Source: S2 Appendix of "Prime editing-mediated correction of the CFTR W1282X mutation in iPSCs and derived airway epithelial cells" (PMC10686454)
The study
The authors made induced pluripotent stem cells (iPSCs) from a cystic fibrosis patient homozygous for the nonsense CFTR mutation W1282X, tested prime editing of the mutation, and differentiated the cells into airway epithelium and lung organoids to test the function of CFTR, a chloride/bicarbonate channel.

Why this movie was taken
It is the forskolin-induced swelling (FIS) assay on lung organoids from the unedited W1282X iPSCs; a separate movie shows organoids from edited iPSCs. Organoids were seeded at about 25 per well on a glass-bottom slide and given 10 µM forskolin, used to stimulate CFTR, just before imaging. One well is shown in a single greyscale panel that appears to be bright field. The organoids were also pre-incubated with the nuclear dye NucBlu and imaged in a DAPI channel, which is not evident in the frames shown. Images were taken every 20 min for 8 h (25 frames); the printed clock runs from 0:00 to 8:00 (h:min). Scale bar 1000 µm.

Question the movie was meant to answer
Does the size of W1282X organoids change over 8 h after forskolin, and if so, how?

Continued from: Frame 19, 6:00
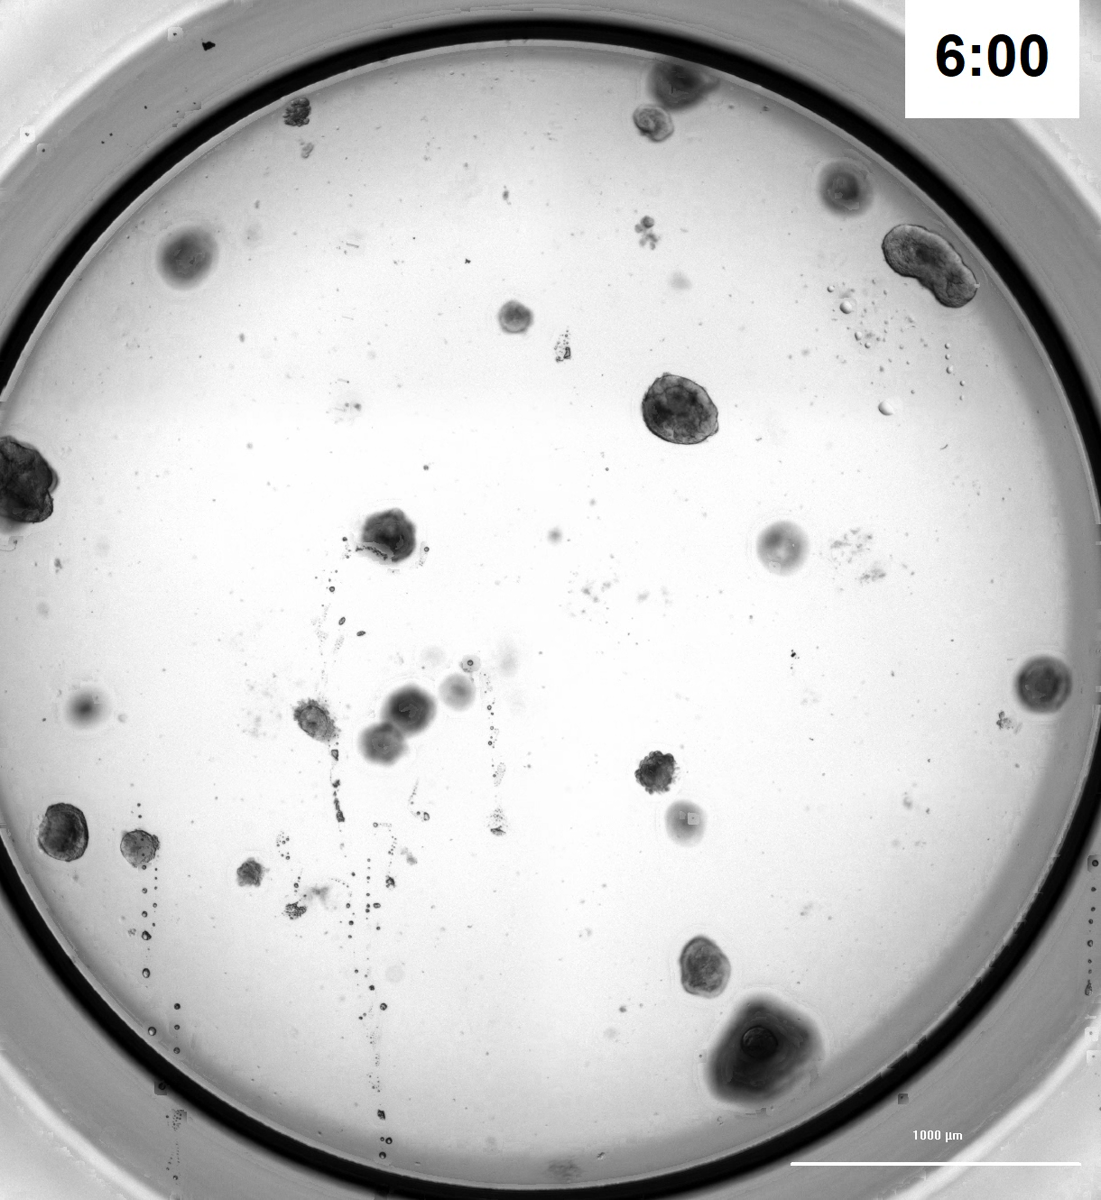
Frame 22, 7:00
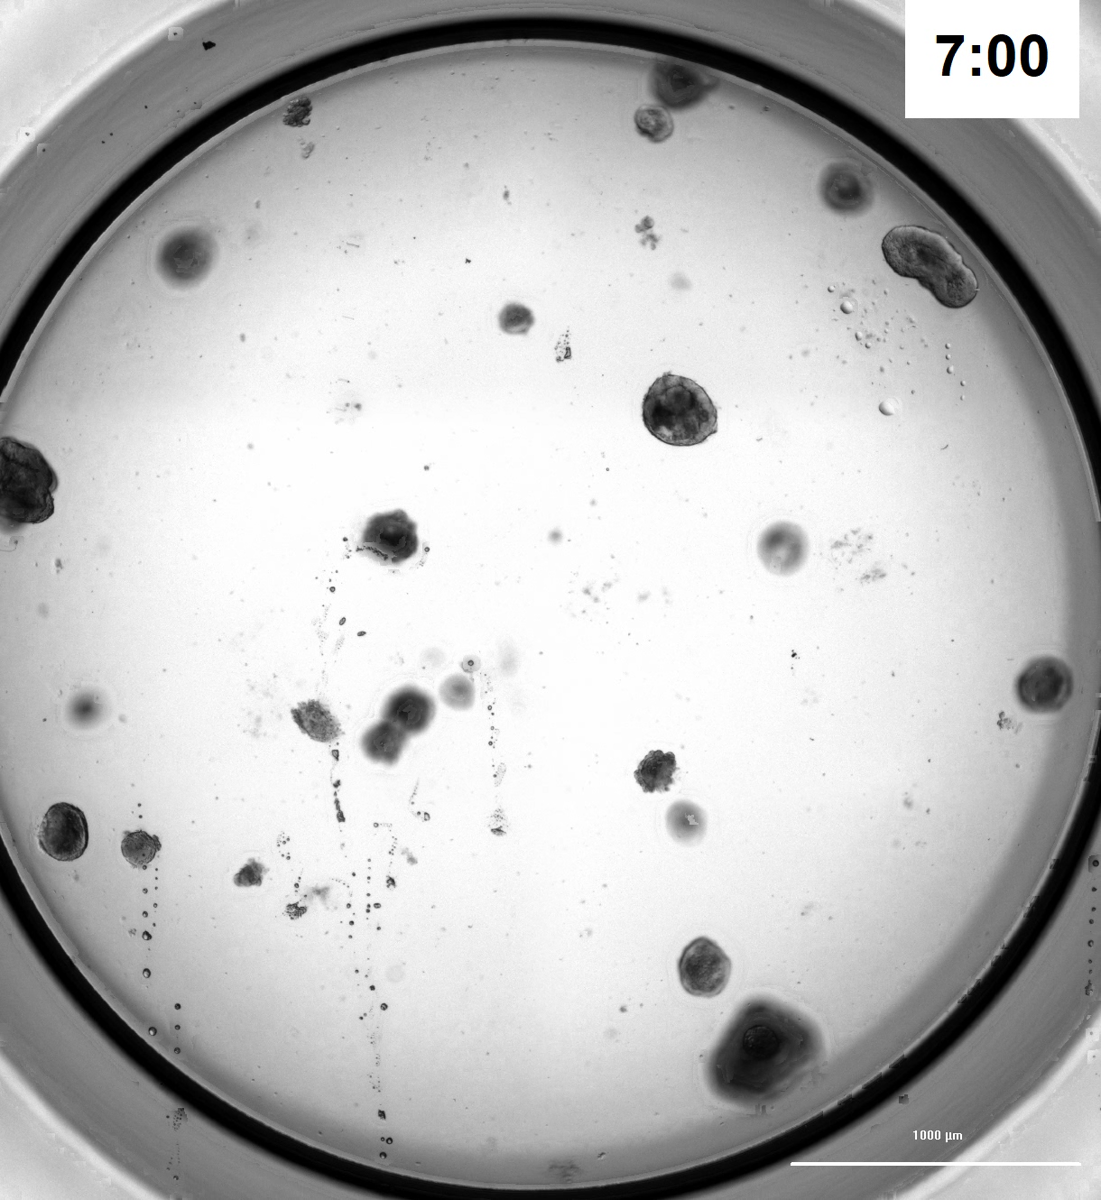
The organoids still do not inflate at seven hours. Their slow remodelling continues without net fluid gain, as expected if cAMP-driven secretion remains too weak to outpace absorption or leak. The lobed central organoid shows this best: a pale patch enlarges at one side of its dark core and its outline becomes slightly rounder, but its length and width barely change. Its cells or a little internal fluid are probably being redistributed, though rotation or focus could contribute. The bean-shaped organoid also gains a smoother, clearer rim without enlarging.

Smaller organoids keep compacting. The paler member of the touching pair darkens and narrows, while the bridge joining the two thickens from about 118 to 134 µm, so the pair is being drawn together, probably by adhesion and contraction, rather than pulled apart. The small round organoid above the centre becomes denser, and the knobbly one low in the well becomes more angular. The fringed oval organoid instead broadens unevenly as its core outline breaks up into the ragged edge. That looks more like cells loosening or shedding than a filling lumen, although cell death remains unproven.

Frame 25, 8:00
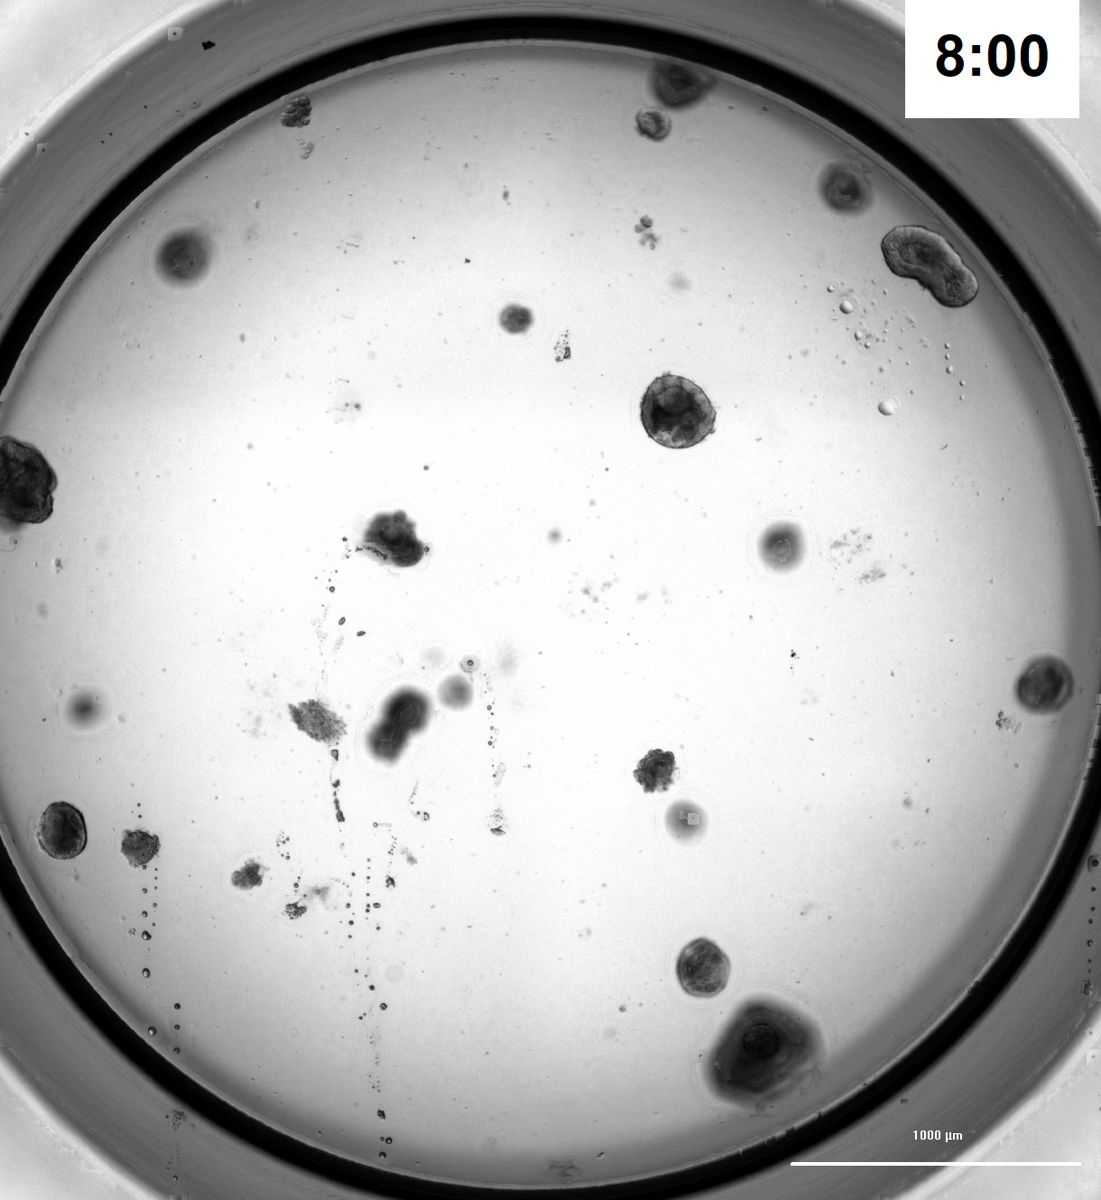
The W1282X organoids finish eight hours of forskolin exposure without collective swelling. The lobed central organoid rounds further and its pale rim stands out around the dark core; its projected area ends only about 12% above its starting value, gained slowly, and the bean-shaped organoid stays the same size. Any residual CFTR-driven secretion therefore remains too weak to produce clear net inflation, although leak, stiff walls or poor health could contribute.

Remodelling continues in the smaller organoids. The touching pair becomes more uniformly dark in the middle of the hour and shorter overall, and the waist between them is now only slightly narrower than the smaller lobe. The two epithelia may be pressing together or beginning to fuse, though rotation is possible. The organoid above them pushes out a dense lobe on one side, more like tissue shifting or turning than lumen filling. The small round organoid above the centre shrinks as well as darkening. The fringed oval organoid spreads into a more ragged, elongated shape, and the knobbly one low in the well roughens further, consistent with cell loosening or shedding.

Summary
Forskolin should raise cAMP and open phosphorylated CFTR, so chloride, then sodium and water, enter a sealed lumen and stretch the epithelium. W1282X homozygosity should leave little functional channel to do this; the truncated channel's open probability is below 0.01 in excised patches (PMC4805204).

At 0:00 the organoids ranged from pale, rounded forms to dark, folded ones. Through 2:00 they kept almost the same size while some internal folds shifted. From about 3:00 three small organoids began to bleb, and by 4:00 the one near the upper wall was knobbly, the small dark oval one had roughened and the oval one beside the touching pair was fringed. By 6:00 several pale organoids were denser, and more small ones carried rounded cells or blebs. By 8:00 the touching pair, its waist filling in steadily since 4:00, had become one compact, peanut-shaped mass, and the fringed organoid beside it had spread into a ragged patch.

Several larger organoids instead became smoother and rounder. Net secretion therefore never visibly inflated the group. Contraction, rearrangement and probable cell shedding dominated, with leak, absorption or declining health as possible contributors.

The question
W1282X organoids show no collective swelling over 8 h. Comparing 0:00 with 8:00, most larger ones keep their size to within about 10–15%, several small or pale ones shrink or roughen, and the ragged one broadens by about a third without inflating. The central organoid is a modest exception: its projected area grows by about 12% as it rounds, so limited fluid gain or a shape change is possible.

The companion movie of edited organoids shows what swelling looks like in this assay. Eight measured ones gained roughly 15–55% in projected area by 2:00, and most reached two- to threefold by 8:00 as clear lumens opened. Published lung organoids behave similarly: corrected ones reached 2.12-fold at 12 h, F508del ones 1.03–1.11-fold over 24 h (PMC8666609).

The size question is answered clearly for gross swelling, but partly for small changes, because focus varies and volume is not measured. The contrast with edited organoids fits loss of CFTR-driven secretion. It does not prove it: several of the edited ones already had a clear wall and lumen at 0:00, there is no vehicle or CFTR-inhibitor well, and the deterioration from 3:00–4:00 onward complicates interpretation.

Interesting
1. Smaller organoids mostly become knobbly or ragged from 3:00–4:00 onward, whereas several larger ones smooth and round, with only a few blebs on the central one. Small epithelia may be more vulnerable to death, or to damage from dye and repeated DAPI exposure. The pattern is fairly clear, the cause uncertain. Annexin V or caspase reporters, with unlit, dye-free and vehicle wells, would test it.

2. The central organoid's pale rim, present from the start, becomes rounder and partitioned around a darkening core by 8:00. This could be an epithelial wall coming into view, small fluid pockets, or residual or CFTR-independent secretion. I have low confidence, since focus or rotation could contribute. Confocal stacks with apical and junction markers, plus CFTR and TMEM16A inhibitors, would separate these.

3. The touching pair darkens and compacts together between 4:00 and 8:00: the waist widens from about 90 to 140 µm while the larger lobe hardly changes width. The organoids may be adhering, fusing or contracting as their lumens empty. Joint compaction is moderately certain, fusion is not. Mixing differently labelled organoids and imaging membranes in 3D, with and without myosin inhibition, would test this.

